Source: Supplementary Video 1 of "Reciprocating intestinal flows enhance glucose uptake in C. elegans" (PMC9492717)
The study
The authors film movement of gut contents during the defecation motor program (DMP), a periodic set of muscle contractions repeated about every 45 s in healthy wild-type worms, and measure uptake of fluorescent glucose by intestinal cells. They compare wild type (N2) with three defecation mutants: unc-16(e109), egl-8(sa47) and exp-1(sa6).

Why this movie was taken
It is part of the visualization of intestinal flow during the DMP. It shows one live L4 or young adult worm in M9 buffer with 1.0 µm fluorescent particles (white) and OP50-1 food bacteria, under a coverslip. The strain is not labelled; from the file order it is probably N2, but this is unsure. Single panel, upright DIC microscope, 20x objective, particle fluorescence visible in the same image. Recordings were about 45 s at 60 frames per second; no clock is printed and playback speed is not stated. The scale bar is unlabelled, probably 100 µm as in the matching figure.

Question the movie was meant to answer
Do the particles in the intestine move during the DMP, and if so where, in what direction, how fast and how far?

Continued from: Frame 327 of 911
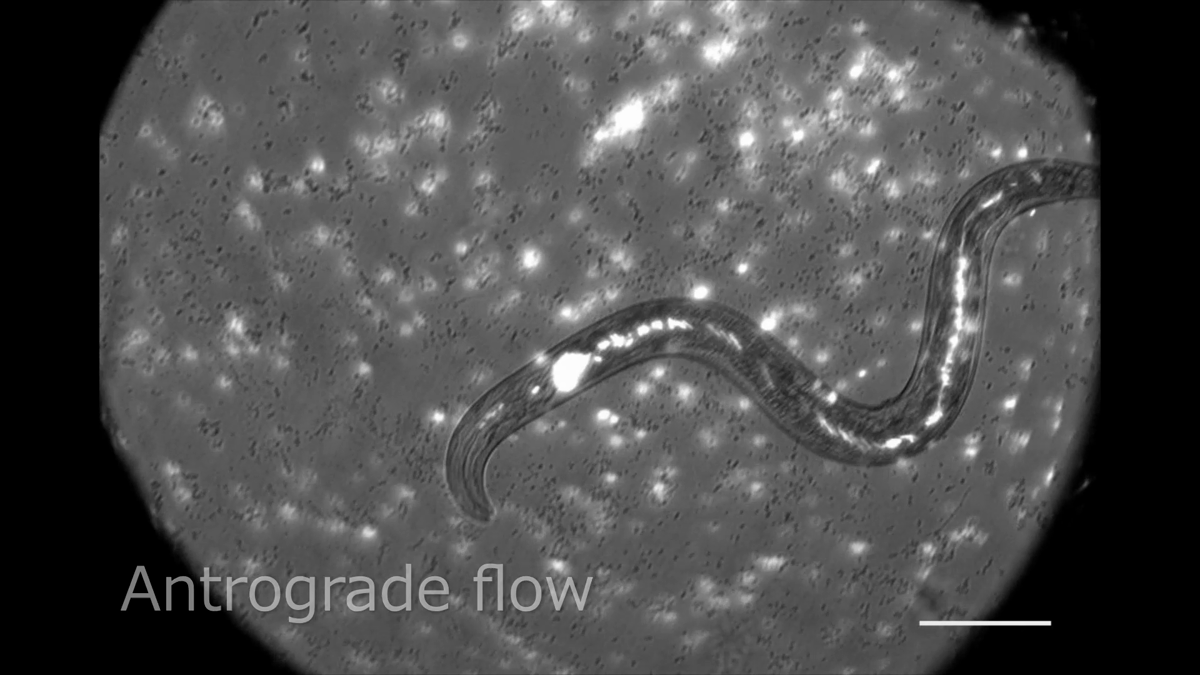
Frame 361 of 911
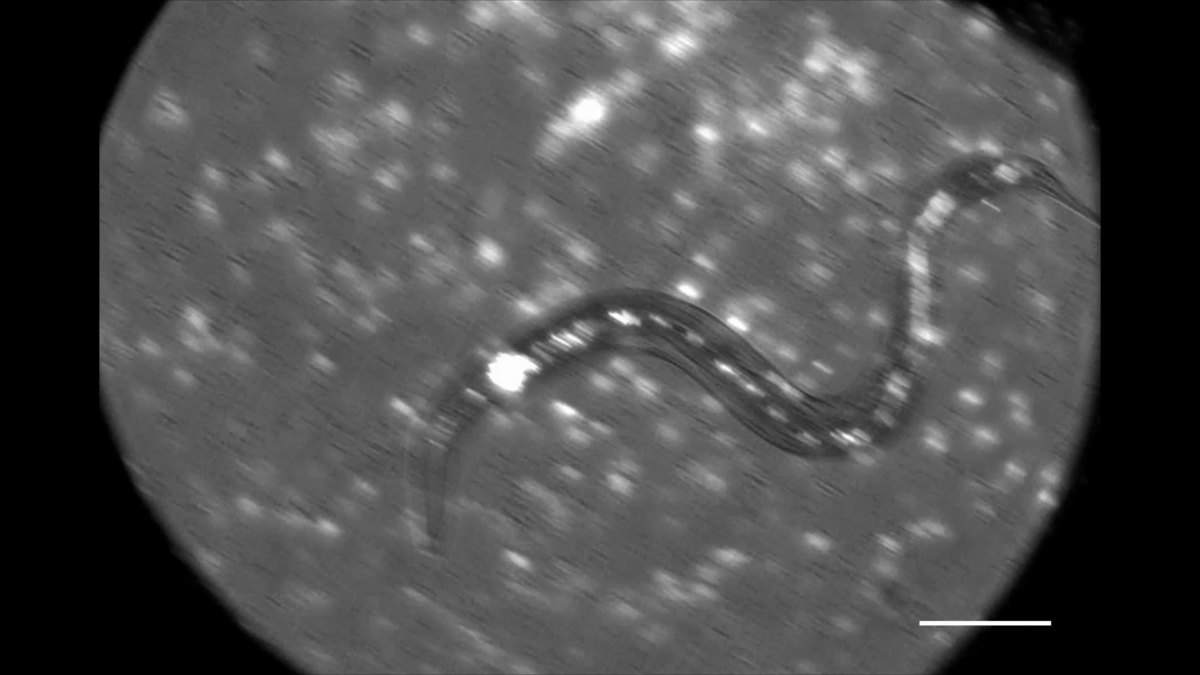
The wild-type gut brings its tailward surge down to a creep, leaving its contents redistributed rather than cleared. Midbody beads are still streaking at first, then shorten to points and creep only about 30 µm farther, if the bar is 100 µm, so the pressure difference driving them has fallen but not vanished. The posterior column extends roughly 40 µm farther toward the anus, and separate beads lie beyond it, close to the anal end.

The midbody that had emptied now holds a sparse chain of beads, probably fed by the loosening anterior file. The dense anterior mass spreads a short tongue toward it but mostly stays put, so retention there outlasts the return flow.

The worm then moves slightly forward relative to the debris, so the late blur reflects body and field motion more than renewed luminal flow. The tapering tail re-enters view with no bolus beside it or on the ground the anus occupied while out of view, so a compact expulsion there is unlikely.

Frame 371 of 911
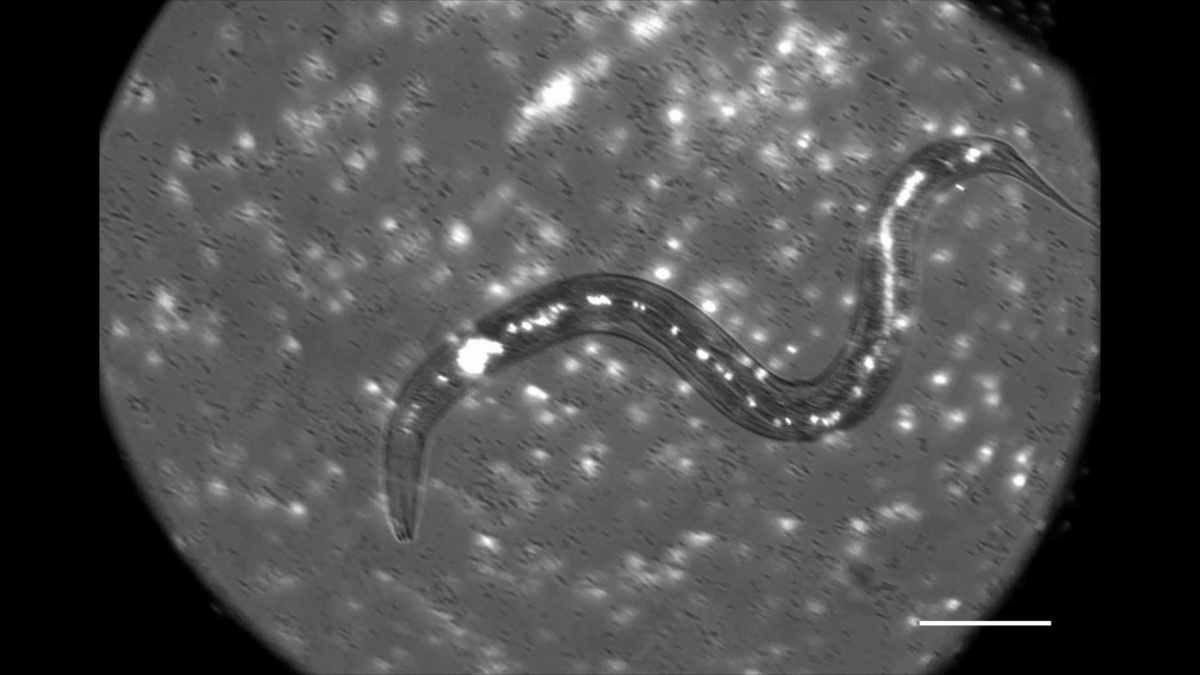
The gut's contents keep creeping tailward, slowly, so the return flow has slackened without fully stopping. Worm and outside debris shift together, but along the gut the midbody beads slip about 8 µm toward the tail and the rear of the posterior column about 10 to 15 µm, if the bar is 100 µm, while the dense anterior mass keeps its place behind the pharynx. The body's curves hold, so neither an obvious contraction nor crawling is squeezing the tube; residual pressure along the lumen could sustain the creep.

As the field slows and blur fades, the outcome of the back-and-forth flow becomes clearer. Anterior contents remain packed behind the pharynx, separate beads thread the midbody lumen, and the posterior intestine is loaded again, with a small cluster lying near the anal end. The motor program has therefore redistributed contents along the epithelium and left much of them in the lumen. No bolus lies along the ground the anus has just crossed, so expulsion of a compact bolus while the tail was out of view is unlikely.

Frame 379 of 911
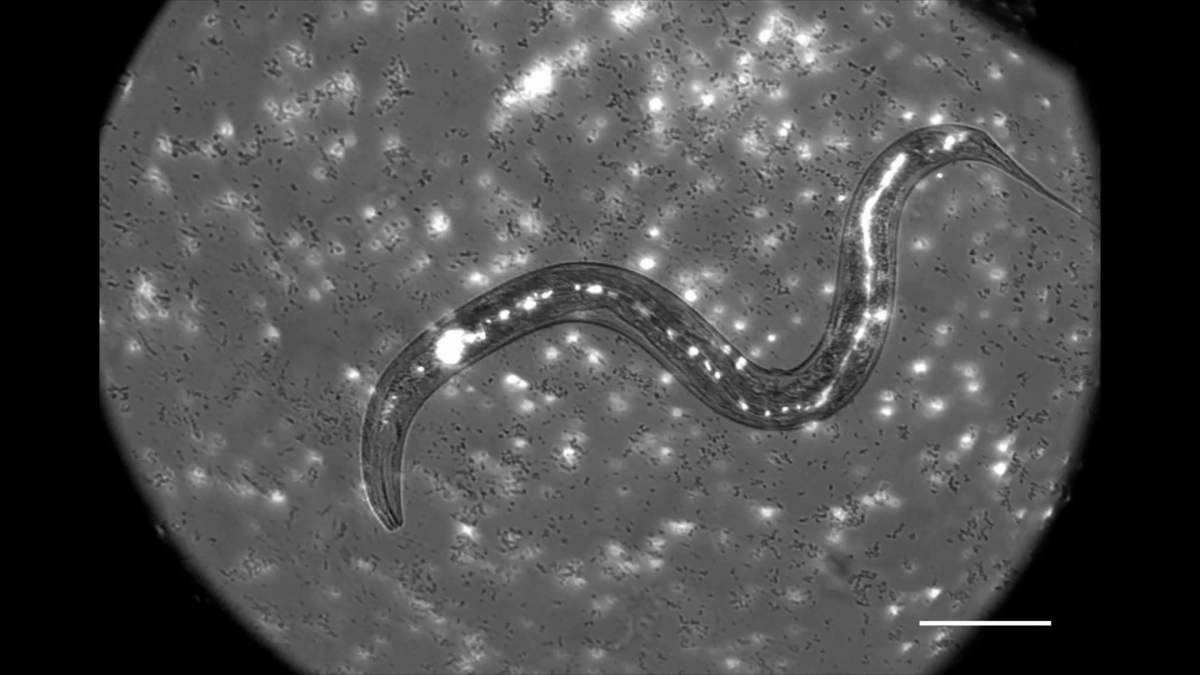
The wild-type gut keeps moving its contents tailward, and the midbody flow quickens a little. Measured against the outside debris, the midbody beads slip about 5 to 10 µm toward the tail, if the bar is 100 µm, while the dense anterior mass moves about 5 µm the other way. The spacing between them therefore widens by roughly 15 µm, faster than in the preceding interval.

The worm also bends its head a little more and its posterior bend shifts slightly forward, so the mass is probably carried with the body while looser beads lag in the fluid. Residual pressure equalisation alone should slow rather than quicken, so gentle lengthening of the anterior body as its muscle relaxes, or a fresh push from the front, might add to it. The movement so far is much smaller than the earlier surge and runs tailward, so it is not the headward start of a new motor program.

As the field slows, less blur shows a thin bead line joining the midbody to the posterior column, so the lumen through the bend is open. The tail cluster holds its place, and no expulsion is visible.

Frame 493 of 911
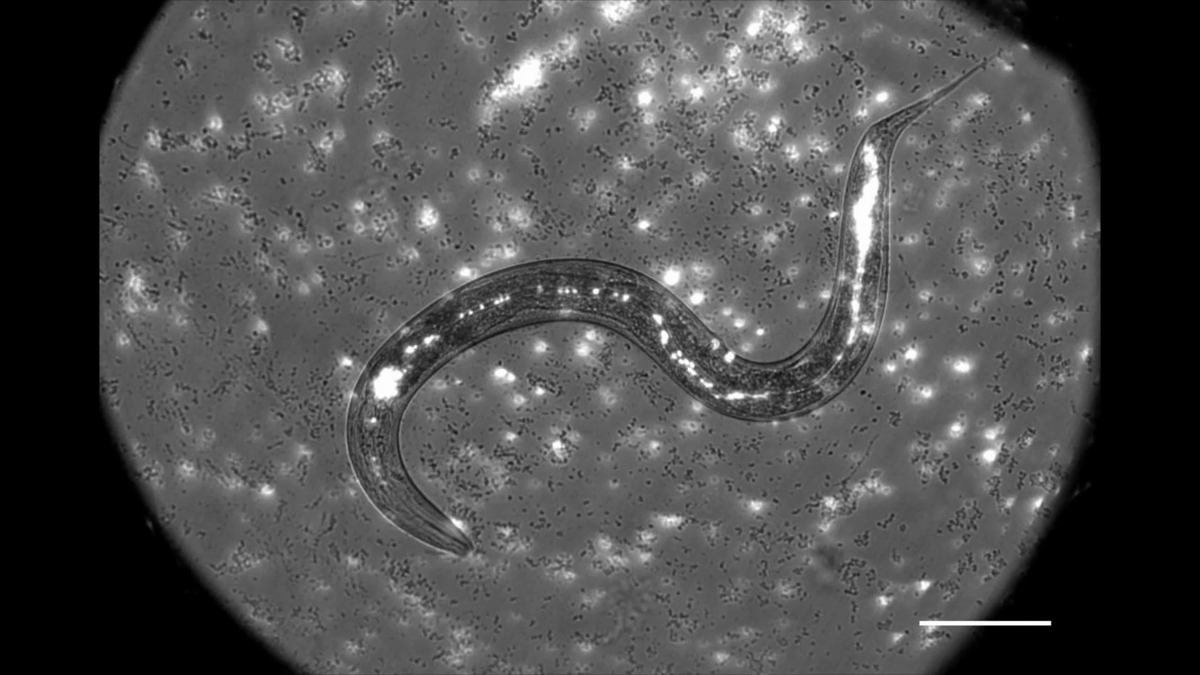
The gut sends its contents tailward in a third surge, then a weaker fourth, while the worm crawls forward. Early in the interval, midbody beads streak toward the tail about as fast as in the surge before it, gaining roughly 60 µm near the posterior bend and up to 125 µm farther forward, if the bar is 100 µm. They pause near frame 450, slip another 15 to 30 µm and stop. The dense anterior mass keeps its distance from the mouth, but beads from its rear string out into a broken chain and it becomes smaller.

The posterior column closes the gap to the cluster near the anus, then forms a thicker deposit just ahead of it, so the anal end is refilling. Flow that comes in separate pulses does not fit simple recoil or steady transit. The tail is in view and no plume leaves it, so voiding cannot be lowering the pressure behind; the push probably comes from the front, perhaps from feeding, anterior muscle or head bending, none of which can be resolved. The anus is probably closed and retaining material for a later cycle.

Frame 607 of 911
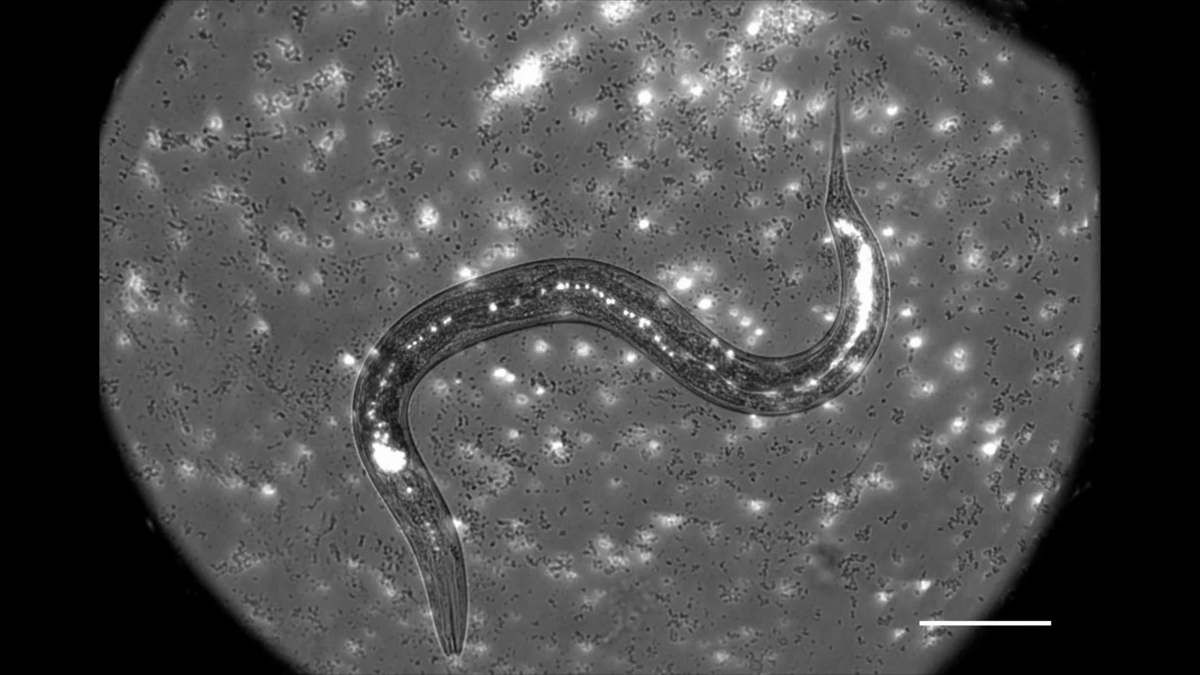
The wild-type gut pushes part of its contents back headward, a milder and more local reversal than the first. The worm crawls forward along nearly its own track, its head uncurling, and the dense anterior mass moves about 55 to 60 µm with the body, if the bar is 100 µm, still at much the same distance from the mouth. The anterior midbody beads advance even faster than the body: they first creep forward, then between about frames 547 and 595 run roughly 70 µm headward along the gut before stopping. Beads farther back shift about 40 µm, those near the posterior bend only about 20 µm, and the posterior deposit hardly at all.

Because the displacement grows toward the head and the deposit stays put, a squeeze at the tail end is an unlikely pump. The bending midbody probably narrows its own lumen, or the anterior lumen opens as the head straightens; the movie does not show which.

The posterior deposit becomes more compact, its rear close to the anus. Gentle pressure against a closed anus probably holds it there, although the tighter bend could also bunch the beads. No plume appears.

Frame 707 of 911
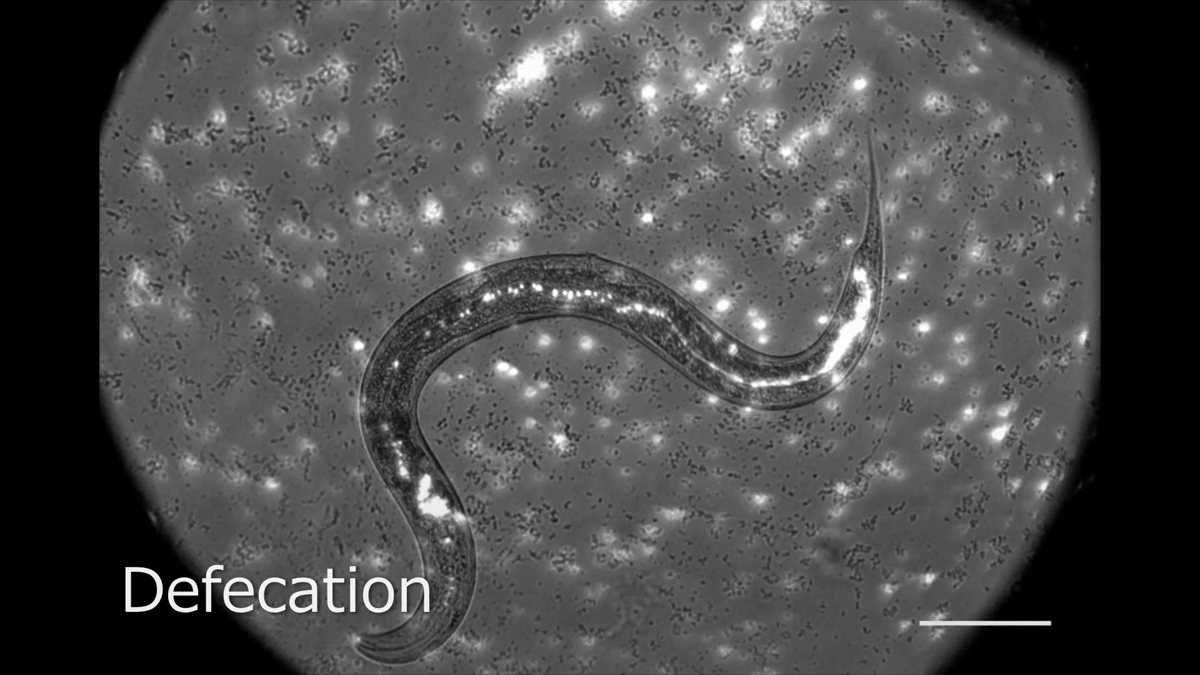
The wild-type gut lets its midbody contents slide back tailward while the worm crawls, with its posterior end loaded as the authors' "Defecation" label appears. The head curls and the tail is drawn forward. The dense anterior mass advances roughly 50 µm with the body, if the bar is 100 µm, but the midbody beads lag, slipping about 50 to 90 µm tailward along the gut, mostly before frame 660. The main file then nearly stops, while a few beads shed by the mass run on to join it. The mass becomes notched with a lobe reaching tailward, probably because bending deforms the anterior lumen.

The tail bend opens, yet the posterior deposit stays compact with its rear close to the anus. This weakens my suggestion that the tighter bend bunched it and favours retention by a closed anus. Ahead of it, beads now form a nearly continuous thin line, so the narrow lumen there is filling.

The label probably announces the next motor program or its expulsion. So far no plume, abrupt loss of the rear beads or fast headward surge is visible, so neither can be confirmed yet.

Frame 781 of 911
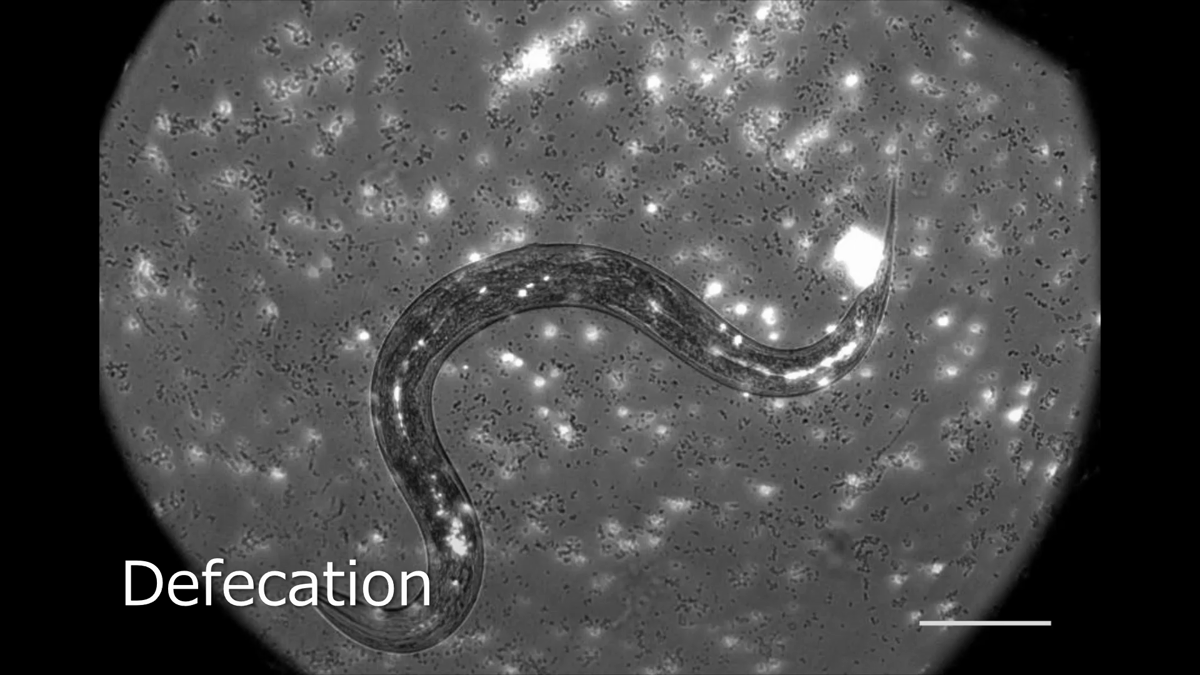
The wild-type gut now expels waste: the stored posterior deposit leaves through the anus as a dense bolus beside the tail. The deposit sits still at first, then its rear narrows into the anal opening and nearly all of it is gone within about eight frames, so it was retained behind a closed anus rather than leaking away. Such abrupt opening fits enteric muscle contraction, which other work attributes to GABA from AVL and DVB acting through EXP-1 (PMC9120479). No headward push precedes it in this interval: the midbody beads hold their place until the anus opens.

As the bolus leaves, the remaining contents streak tailward, then slow. Midbody beads run into the emptied posterior lumen, rebuilding a thinner column, while the anterior mass loosens and sends a string of beads behind it. Lower posterior pressure after voiding probably draws this flow, perhaps helped by anterior pressure; the worm's forward shift is too small to explain it.

The bolus stays compact where it was dropped. The first back-and-forth flow left none on the ground the anus had occupied, so it probably only redistributed contents.

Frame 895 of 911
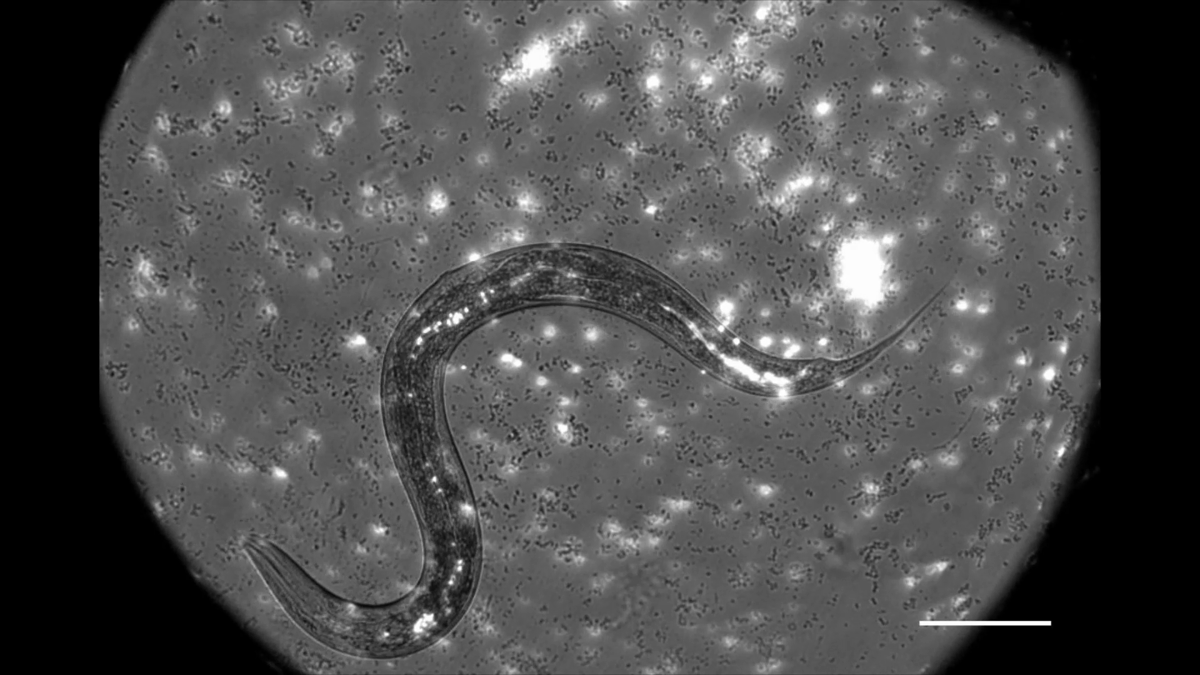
The wild-type gut has closed behind the expulsion and is reloading its posterior end. The worm crawls away from the bolus, which stays behind as a loosening clump, confirming that this material left the body. Nothing more visibly streams from the anus, so the enteric muscles have probably relaxed.

Inside, the thin posterior bead line thickens into a dense deposit that then travels forward with the body, stopping just short of the anus. A midbody file seems to drift tailward as the worm moves ahead. It therefore slips back along the gut, perhaps by 100 µm if the bar is 100 µm, although single beads cannot be followed reliably. This drift looks faster at first and then slows, as expected if voiding lowered posterior pressure; feeding and body bending could also contribute.

The anterior mass mostly rides with the body while trailing a string of beads. Expulsion thus cleared mainly the terminal store, and contents from farther forward are replacing it. No new headward surge is visible.

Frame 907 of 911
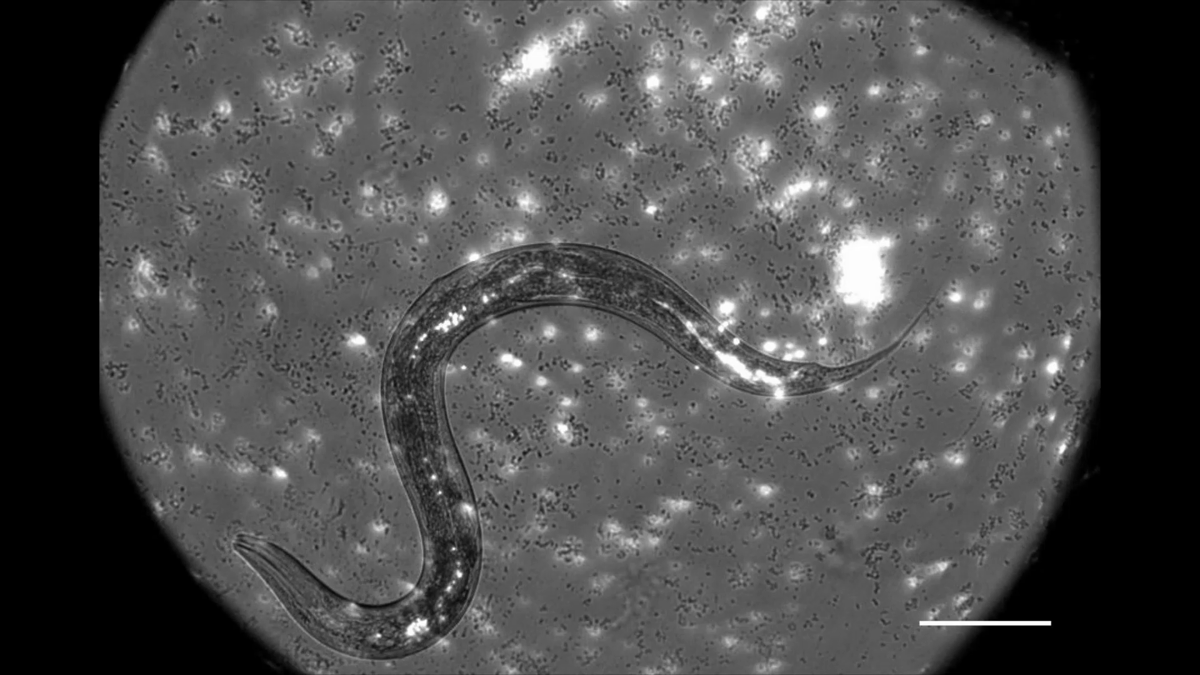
The wild-type gut remains in its quiet phase between programs, with the posterior store held just ahead of the anus while slow tailward transit continues. The worm crawls forward about 7 to 10 µm, if the bar is 100 µm. The anterior mass and the posterior deposit travel with it by about the same amount. The midbody beads instead stay almost fixed relative to the outside debris, so they slip back along the gut by several micrometres.

This small lag resembles the earlier drift during crawling. Loose beads probably yield to gentle fluid pressure and body movement, while the packed contents at either end are carried along. The bolus receives no visible new material and the deposit does not shrink, which fits a closed anus and relaxed enteric muscles. No headward surge or abrupt contraction appears, so the next motor program has not visibly begun.

